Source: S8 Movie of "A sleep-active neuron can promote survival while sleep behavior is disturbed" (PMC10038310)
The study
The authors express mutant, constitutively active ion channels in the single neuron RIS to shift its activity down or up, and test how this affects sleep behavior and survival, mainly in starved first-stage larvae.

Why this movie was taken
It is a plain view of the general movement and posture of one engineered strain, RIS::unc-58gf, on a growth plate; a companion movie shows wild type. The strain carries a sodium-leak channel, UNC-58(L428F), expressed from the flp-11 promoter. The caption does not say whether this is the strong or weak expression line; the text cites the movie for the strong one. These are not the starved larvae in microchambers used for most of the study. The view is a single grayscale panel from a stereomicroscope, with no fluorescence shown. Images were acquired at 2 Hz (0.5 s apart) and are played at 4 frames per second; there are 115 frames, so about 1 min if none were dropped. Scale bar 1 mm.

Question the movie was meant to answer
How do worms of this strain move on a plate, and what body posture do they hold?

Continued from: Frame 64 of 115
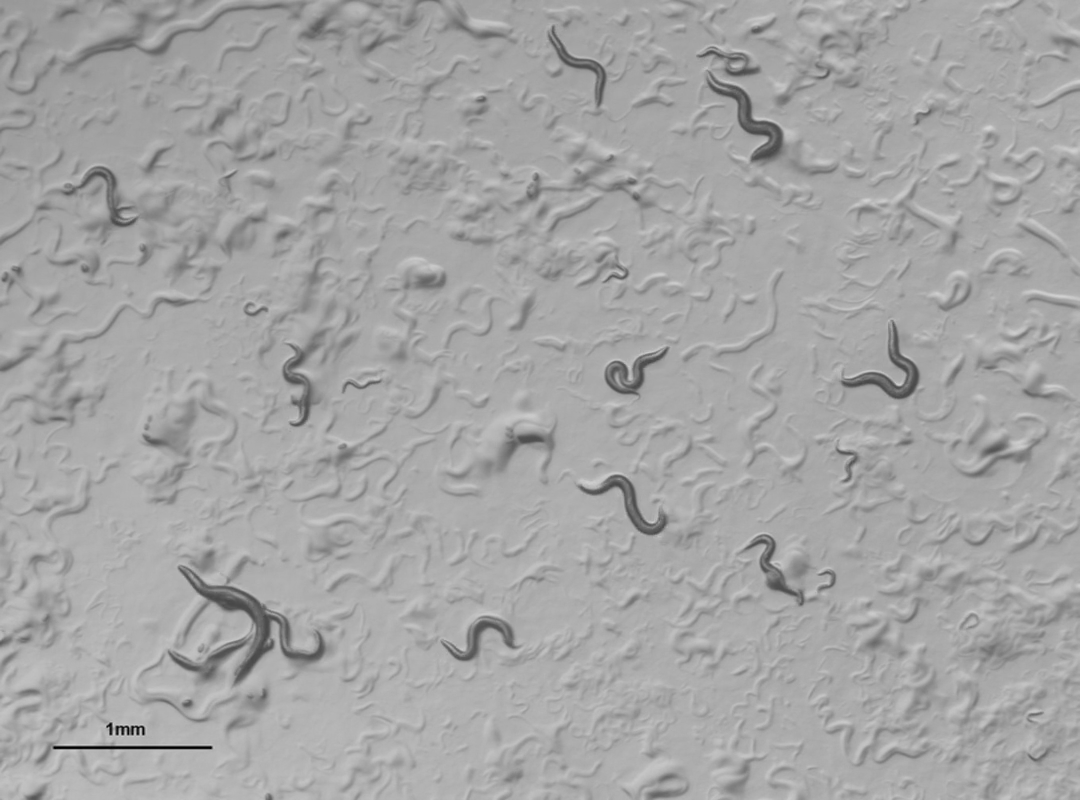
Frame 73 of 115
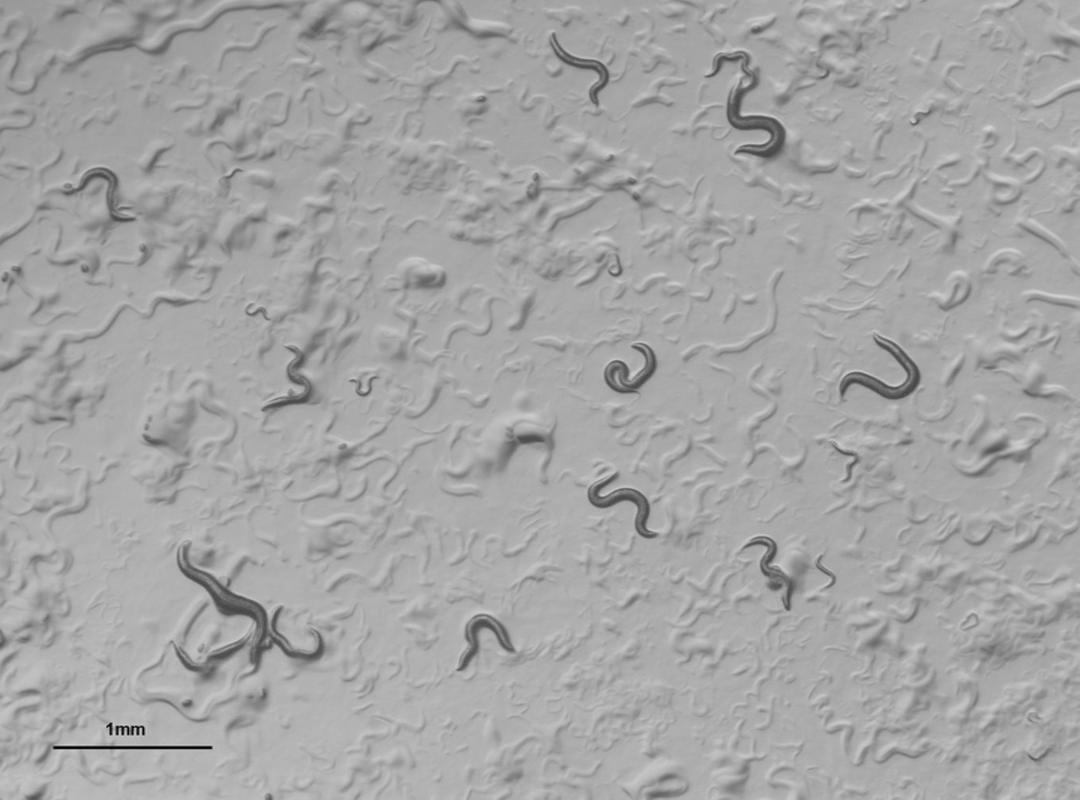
The largest worm's motor circuit drops out of propulsion while its head keeps searching. Its tail withdraws only about 0.1 mm in 4.5 s, but the head bends to one side by about 2-2.5 s, then swings back and lifts.

The wavy worm's probable reversal lasts about 1 s more. The end that had trailed, probably the head, then sweeps across and folds back into a deep V, while the tapered tail is drawn about 0.25 mm out of the curl it had pushed into the surface. This looks like backing up followed by a sharp head turn and a short forward move. In other work, RIS also acts in awake worms: its calcium rises before slowing and reversals (PMC6736843), so altered RIS could interrupt runs without causing sleep. Alternatively, a chronically depolarized RIS may lose the sharp activity changes needed to induce sleep; neither is tested here.

The coiled worm now curls its free end inward, extending a coil about 36 s old. The S-shaped worm opens into a broad U around a nearly fixed apex, and small larvae also rebend. This continual reshaping argues against population-wide sleep, though ordinary dwelling still fits the poor travel.

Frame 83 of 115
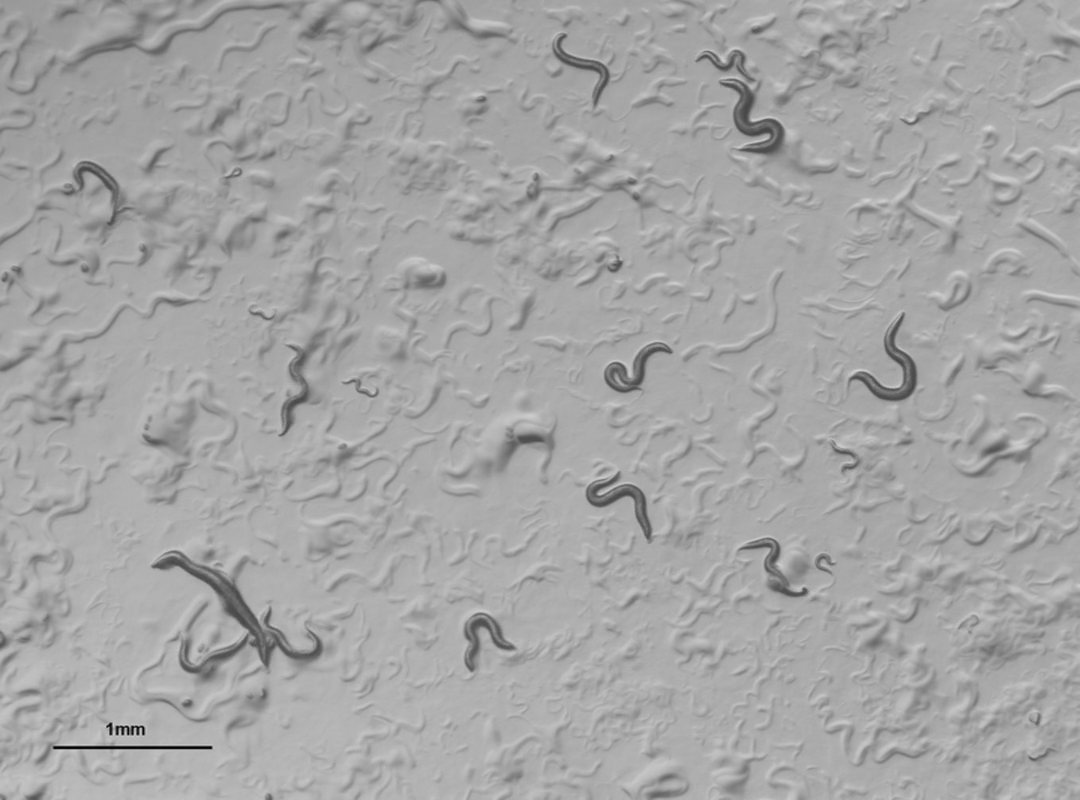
The worms' motor circuits are now working almost purely at one end of the body: bends form and reverse there but seldom pass along it, so travel nearly vanishes. Over 5 s the largest worm's tail stays within about 0.1 mm while its posterior bend straightens. Its head curls one way, lifts by about 1.5 s, then sweeps steadily across to bend the other way.

The coiled worm swings its free end from inward to outward, keeping a coil now about 41 s old. The U-shaped worm swings one end outward around a nearly fixed apex, and the wavy worm straightens its tapered end while its other stays folded. Small larvae still rebend.

Head muscles are driven partly by their own motor neurons, so searching can continue without the body wave. In other work, RIS inhibits command interneurons such as AVA and AVE (PMC7053779), which could weaken propulsion. Yet sleeping worms with defective RIS mainly fail to still their heads (PMC7252393), so strong RIS output would be expected to quiet this searching too. The mobile heads may mean that leaky drive gives only weak or uneven output, but that is a guess, and feeding worms dwelling on food would probably look much the same.

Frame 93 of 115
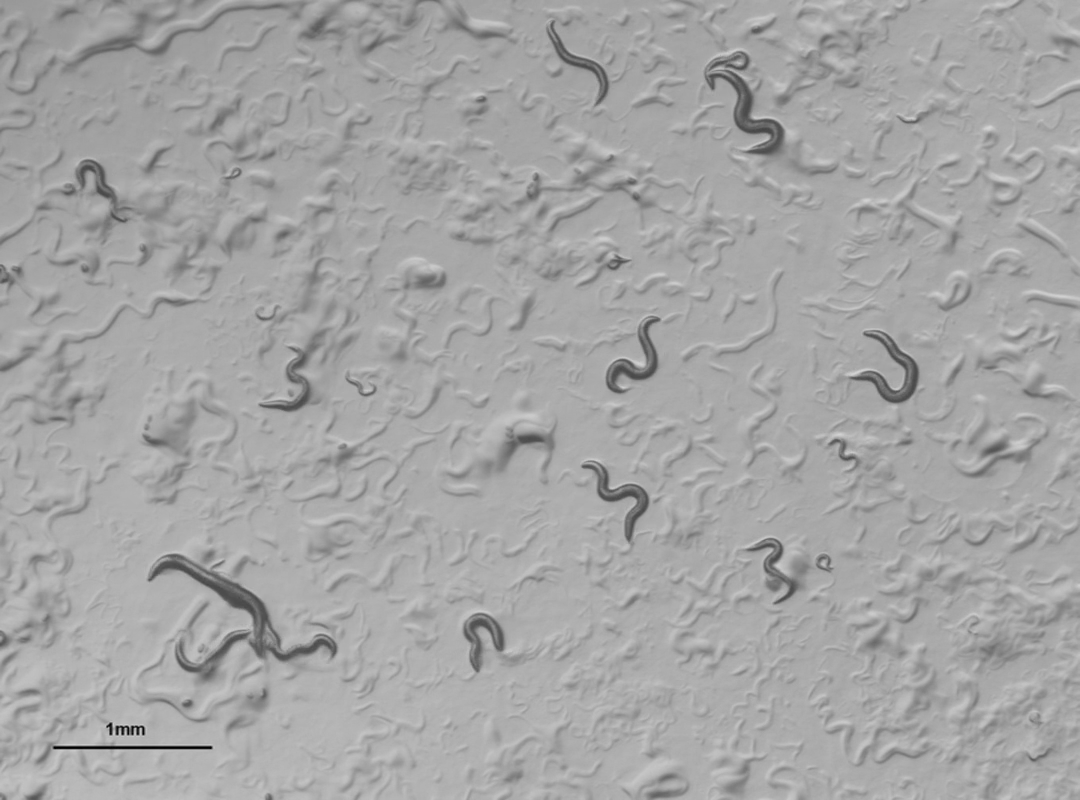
The motor circuits are passing bends deeper into the body again, so the near-total restriction to one end that I described was temporary. The coiled worm shows this best. Its free end lifts over about 2.5 s, then its midbody kinks, and by 5 s the coil has opened into an S, ending a posture held for about 43 s since the start. That coil was therefore probably sustained but reversible muscle tone, not a fixed deformity. The folded wavy worm below it also opens, within about 3.5 s, into a two-bend wave.

Propulsion still barely follows. The largest worm bends its straight midbody but stays nearly in place, while the U-shaped worm and a smaller S-shaped worm across the group swing one end around an anchored body. A thick-bodied neighbour extends one end onto a small larva, which loops up; touch could be the trigger, but the larva was already rebending.

Excess RIS output may weaken the drive that sustains runs, though dwelling on food remains possible.

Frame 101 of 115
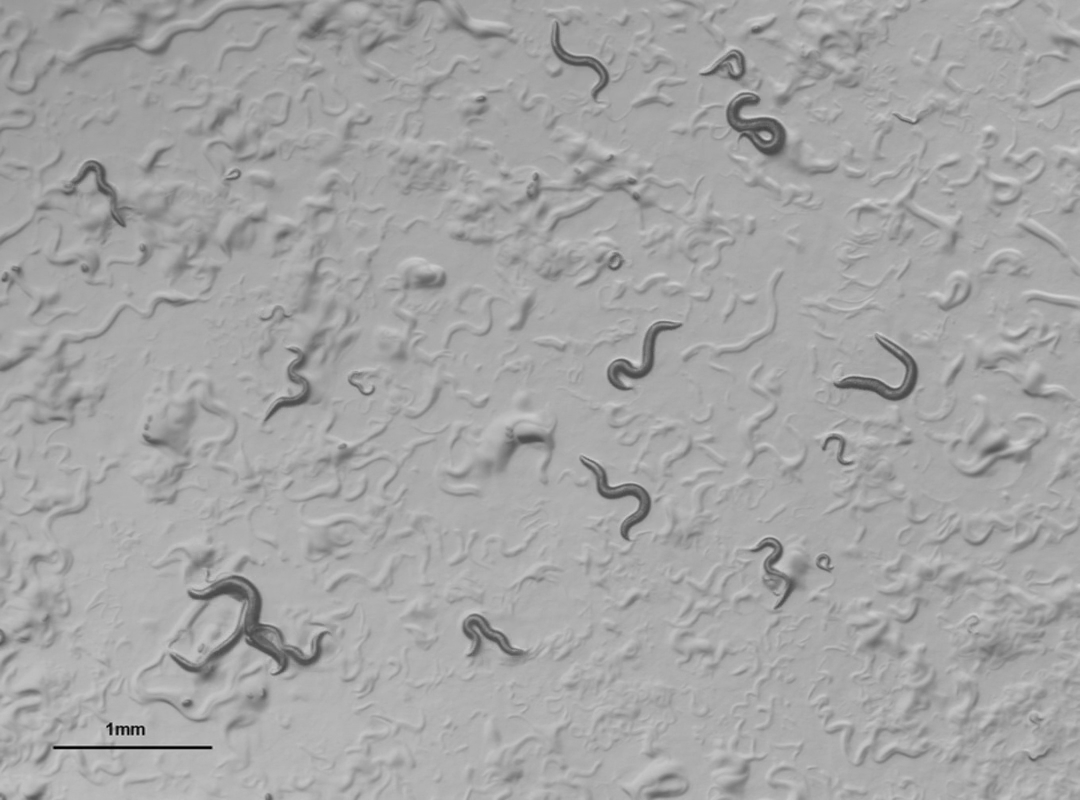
The largest worm and the thick-bodied one beside the larva probably switch into reversals, which would mean the backward motor program still works in this strain. The largest worm first straightens its searching end for about 2 s. It then pulls that end back 0.3–0.4 mm in the next 2 s, arching its body as the opposite tapered end pushes out past the slender neighbour. If the searching end is the head, as its sweeps suggest, this is backing up. The thick worm leaves the larva within about 1–1.5 s and curls its far end into a loop.

Contact with the larva had lasted at least 2.5 s, so a simple touch reflex fits only loosely. A shared vibration could explain the timing, but other worms mainly swing one end around an anchored body.

In other work, backward command neurons such as AVA drive reversals, and RIS activity can precede them. Leaky RIS drive has evidently not locked these circuits off; whether it favours reversals is a guess.

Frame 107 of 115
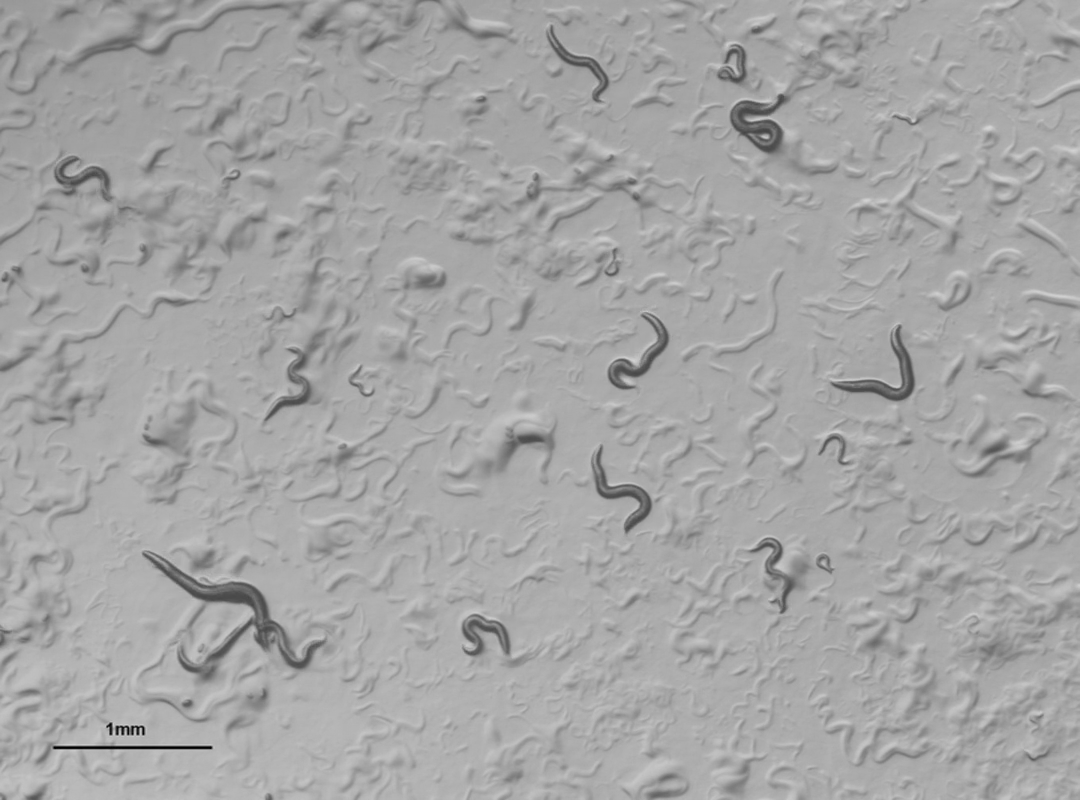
The largest worm switches back to forward crawling, which supports the earlier reading that it had briefly reversed. Its head hooks to one side in the first 0.5-1 s, then opens and reaches outward. The midbody follows and the tail withdraws beside the slender neighbour by about 0.2 mm over 3 s. Command probably passed from backward interneurons such as AVA to forward ones such as AVB, so this animal can still change direction despite the RIS leak channel.

The thick-bodied worm near the larva folds its blunt end tightly against its own body for about 1-1.5 s, then pushes it out again toward a new direction. Its other end, still looped, carries a whip-like tip and is probably the tail, so this fits a deep head turn after a reversal.

A small worm at the edge moves about 0.15 mm as its leading end hooks, mostly in the last second. The U-shaped worm and the formerly wavy worm below it bend mainly one end, while a smaller S-shaped worm across the group holds its bends unchanged. Intermittent movement with curved postures persists, and dwelling could still explain it.

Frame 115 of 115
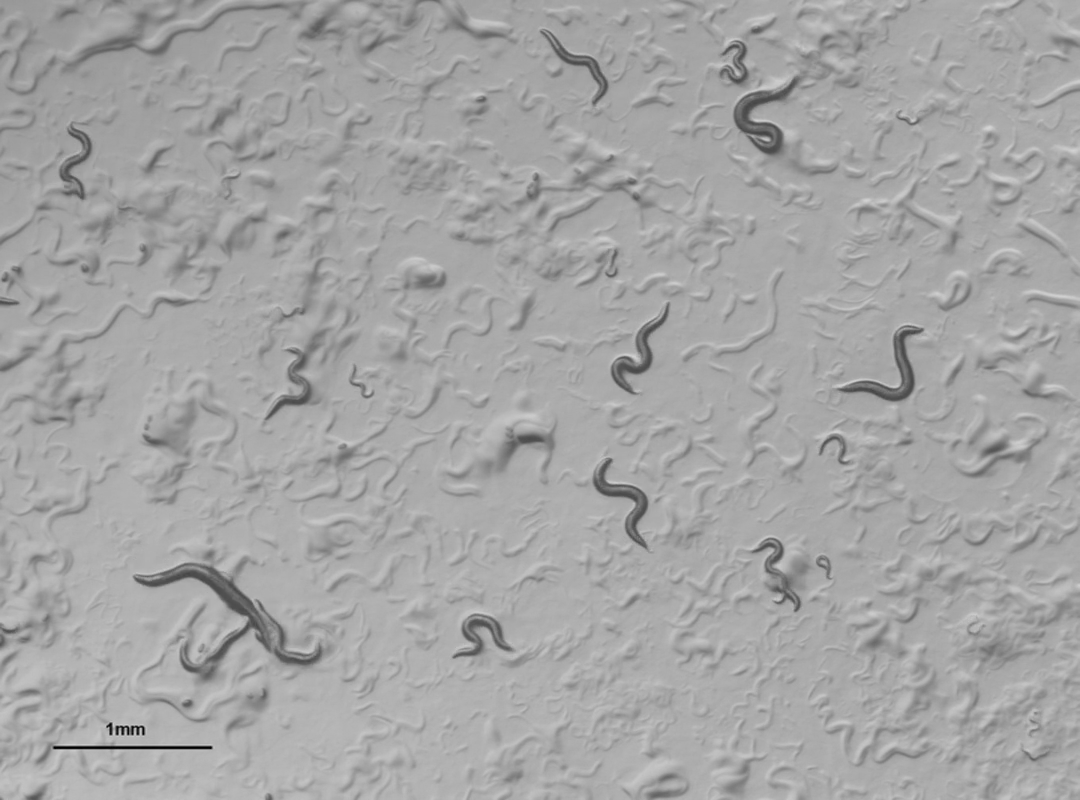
The worms end the minute as they began it, bending actively with short, broken travel. The largest worm's forward bout fades: its searching end creeps out by less than 0.1 mm in 2 s. That end then curls to one side as the midbody bend straightens, so the body wave is changing shape but adds little thrust.

The small worm at the edge makes the deepest turn, closing into a ring by about 1.5 s, then opening into an S pointing a new way by 4 s. This resembles an omega turn, which needs strong contraction along one side. The thick-bodied worm unfolds and extends one end, and the mid-sized worm that was folded earlier slides about 0.1 mm. The smaller S-shaped worm has held its bends for about 7 s.

Over this minute, the strain keeps curved, actively shaped postures and can crawl, turn and probably reverse. It is not uniformly asleep or paralysed. Adult wild-type worms filmed the same way crawl at roughly 0.1-0.24 mm/s, so the poor travel probably belongs to this strain, but food and age were not shown to match and RIS itself is not seen.

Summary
These worms crawl by alternating dorsal and ventral muscle contraction, with command interneurons choosing forward or backward travel. RIS normally quiets this system at sleep onset; here a sodium leak channel should depolarize it. RIS activity is not visible. Throughout the 57 s, worms bend actively but mostly travel in short bouts. The largest worm crawls at about 7-14 s, mainly bends until 20 s, creeps to 22.5 s, then makes one continuous forward run at about 24-31 s, covering 0.55 mm at 0.09 mm/s. It then mainly searches with its head until 48 s, probably reverses at 48.5-50.5 s and goes forward by 53 s. Most mid-sized worms bend one end around an anchored body and finish within roughly 0.2 mm of their start, though one at the edge of the group shifts about 0.5 mm. At least two mid-sized worms also probably back up, near 12-14 s and 31-33 s, and the thick-bodied one near 49-50 s. The coiled worm already has its coil at 0 s and opens it only at about 43-46 s. A small worm makes an omega-like turn at about 53-57 s.

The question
Largely answered. These worms are mobile: they crawl, turn and probably reverse, but with little net travel. They hold curved, often deep S, U, hook or coil postures. Frames 1 and 115 show the small net displacement and persistent curvature; frames 15-24, 50-63 and 98-107 show propulsion and direction changes; frames 83-93 show searching at one end, then the coil opening. The companion wild-type movie differs: its large worms typically move 0.5-1.2 mm net in 5 s and several leave the field, against about 0.1 mm for the largest worm here and 0.02-0.04 mm for most smaller ones. Smaller wild-type worms also tend to move further, about 0.06-0.2 mm per 5 s. Wild-type worms are more extended, spanning about 0.7-0.8 of their body length end to end against 0.5-0.65 here. This is one clip per strain with few animals; some worms here touch, which biases the posture measure, and food, crowding and age are not shown to match. The movies do not show that RIS is responsible. In other work RIS activation freezes posture with muscle tone kept (PMC6736843), so held bends alone cannot exclude RIS-driven stops or brief sleep in individual worms. The starved-larva phenotype is not shown.

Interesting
1. One end keeps bending while the rest stays anchored (frames 73-83). In the largest worm, and probably the coiled one, it is the head. Yet sleeping worms with defective RIS mainly fail to still their heads (PMC7252393), so strong RIS output should quiet them. Leaky drive may give weak or uneven output instead. I am confident of the motion but not the cause. Test: track midline curvature at higher magnification in this strain, wild type and RIS-ablated worms, on and off food, with RIS calcium imaging.

2. One worm kept a tight coil near its tail for about 43 s, then opened it (frames 1, 33, 59, 93). This suggests sustained one-sided muscle tone, perhaps from unbalanced GABA or peptide signalling. The duration is clear, but it is one animal. Test: score coil frequency against wild type, image muscle calcium, and remove *flp-11* or RIS GABA release.

3. The largest worm sustains one 7 s run, yet otherwise stops and probably reverses within seconds (frames 50-63, 98-107), and other worms back up briefly. RIS calcium precedes slowing and reversals in other work (PMC6736843), so altered RIS output could break up runs; neighbours' touch could also trigger changes. Confidence is low. Test: film isolated worms while imaging AVA, AVB and RIS.

